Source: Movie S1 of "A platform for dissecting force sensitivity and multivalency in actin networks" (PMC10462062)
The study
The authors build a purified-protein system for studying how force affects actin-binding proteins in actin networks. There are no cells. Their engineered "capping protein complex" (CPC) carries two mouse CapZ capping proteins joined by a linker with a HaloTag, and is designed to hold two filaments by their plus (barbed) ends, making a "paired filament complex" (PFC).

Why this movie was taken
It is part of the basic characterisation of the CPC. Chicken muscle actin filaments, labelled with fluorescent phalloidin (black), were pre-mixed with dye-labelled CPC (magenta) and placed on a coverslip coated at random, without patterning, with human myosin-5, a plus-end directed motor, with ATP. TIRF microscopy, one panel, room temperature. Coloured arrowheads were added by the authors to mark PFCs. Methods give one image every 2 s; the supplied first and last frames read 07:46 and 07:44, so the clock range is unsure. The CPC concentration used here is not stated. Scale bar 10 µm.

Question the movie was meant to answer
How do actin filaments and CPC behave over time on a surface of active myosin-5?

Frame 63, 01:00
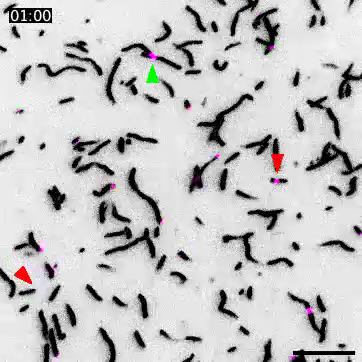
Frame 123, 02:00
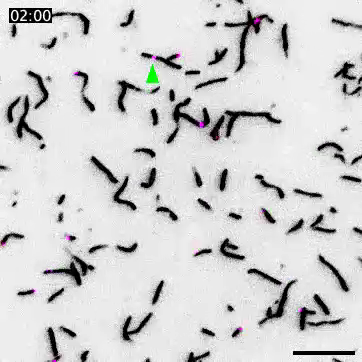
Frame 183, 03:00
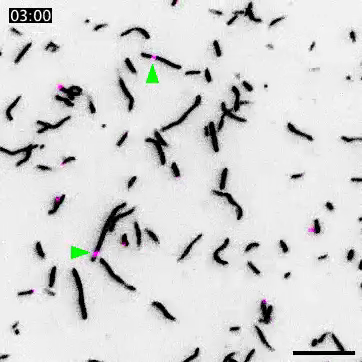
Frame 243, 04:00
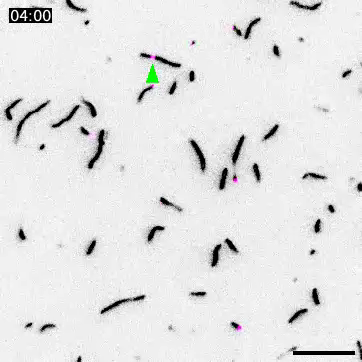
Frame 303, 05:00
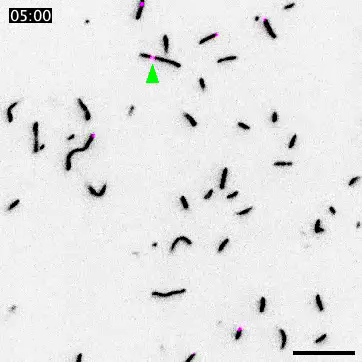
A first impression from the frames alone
A singly visible CPC end stays pinned for over three minutes while its filament swivels. In the sheets, CPC sits at almost the same place from about 01:44 to 05:04. Its short actin arm lies sideways around 04:24-04:36 and points downward by 04:50-05:00. The notes describe only its last minute. A plus-end-capped filament on active myosin-5 should glide away with CPC trailing. One possibility is that a surface motor has reached the capped plus end and holds it as a swivel. CPC stuck to glass, or a second arm too short or too far above the surface to see, would look similar. The site was as durable as most of the marked PFCs or more so, so a stationary CPC does not by itself prove tug-of-war.

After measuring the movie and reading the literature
A capped filament end pinned like a hinge
In one event, a short actin filament on active motors stayed attached to one spot by its capped end for about three minutes while its free end jumped between a few directions, holding each for about 20 to 55 seconds; what holds the end is not known.

Untested first: no supplied movie shows full CPC without actin on this surface, or labels the motors. The cause of the pinning therefore cannot be decided.

What is seen is one event. On active myosin-5, a filament with a capped plus end should glide away with its cap trailing. Here a short arm with CPC at one end stays at one place in the lower right. CPC is detected in 94 of 101 images over frames 107-307. A CPC is near this point from frame 3, but crowding and a 2-px shift limit the claim of one filament to frames 121-311, 190 s, with the arm measured in 93 of 96 images.

The CPC end is the hinge. Axes from five held states meet at one point, stable to about 0.3 px (45 nm) when any state is left out; the far end moves much more than the CPC end. The CPC-side edge of the actin still varies by up to 0.28 um, so a short tether or some sliding remains possible. 'Swivels' needs correcting: the arm is held near 148, 191, 146.5, 186 and 251 degrees for about 20-55 s each, with jumps between. One direction clearly recurs. A free 1.5-um arm should wander within one image, so each hold implies a second, temporary attachment (inference). Arm and CPC then vanish together by frame 313.

The merge hides CPC away from actin, so a bare anchor could be missed.

Surface adhesion of CPC is the plainest cause, about 50%. Captions for S2 and S3 report immobile half-CPC. Against it, those spots carry central actin at close to the chance rate (30/509 and 16/215). A motor at the capped end and a hidden second arm remain open.

The behaviour is not general in this movie: three other pinned single arms that I measured do not show clear jumps. S2-S4 could not test it.

The paper partly contains the event. Fig. 1B labels this same object a single filament complex, while the text describes such complexes as mostly gliding. Fig. 2A shows the random motor field without CPC. The nearest work opened, PMC12056559, simulates actin pinned at one end on motors with the opposite polarity. What is left as new is one example.

A practical caution, from few cases: at (33,290), after a marked pair lost one arm near frame 61, the other stayed still with CPC to about frame 219. Stillness alone does not prove tug-of-war.

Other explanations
1. Surface motor at or near the capped end as swivel (about 20%). For: motors walk to plus ends; joint departure fits a motor letting go. Against: no motor label; minutes of hold in 2 mM ATP would probably need an inactive motor. Not separable from adhesion here.
2. Hidden very short or out-of-focus second arm (about 17%). For: CPC has two caps; second filaments meet or approach this end at frames 117-119, 193, 221, and a joined second filament is seen at (185,337); CPC-end edge varies by 0.28 um. Against: no second arm in held-state median images.
3. Different filaments visiting in turn (about 6% for frames 121-311; open before 121). Against: no empty image, similar arm length 9.5-12 px. Length does vary and neighbours cross, so not zero.
4. Display or compression artefact (about 2%): jumps are measured in actin alone, without drift. Other: about 5%.

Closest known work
PMC12056559 (opened, passages), nearest: simulated actin pinned at one end, free to turn, on motors, including 1-um filaments; gives fluctuation, rotation or beating, and cites older experiments on pinned filaments. Same: one-end hinge on a motor bed. Differs: motors there walk toward the free plus end; here the capped plus end is pinned and the arm holds a few directions.
PMC10462062 (source, opened): same object pictured; immobile half-CPC stated; hinge not described.
PMC3578877 (opened, passages): CapZ-linked quantum dots on trailing ends of gliding actin; stationary dots used for precision; no CapZ hinge in the passages read.
PMC3424228 (abstract only): few-motor gliding theory.
Left as new: one example of a plus-end, cap-side hinge with held directions.

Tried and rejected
CPC shift toward the arm as tether length or tension: withdrawn, display effect. Bare CPC after departure: test insensitive, 2 dark pixels only. Half-CPC hinge in S2/S3: crowded, near-chance count of actin excess. S4: crowded. Other S1 arms: three measured, no clear jumps. 'Both directions visited twice': narrowed to one clear return, since 191 and 186 deg differ. 'Within 25 nm': replaced by a leave-one-out spread of about 45 nm. Eight searches (of which one found the source) gave no closer paper; last count is seven topic or title searches.

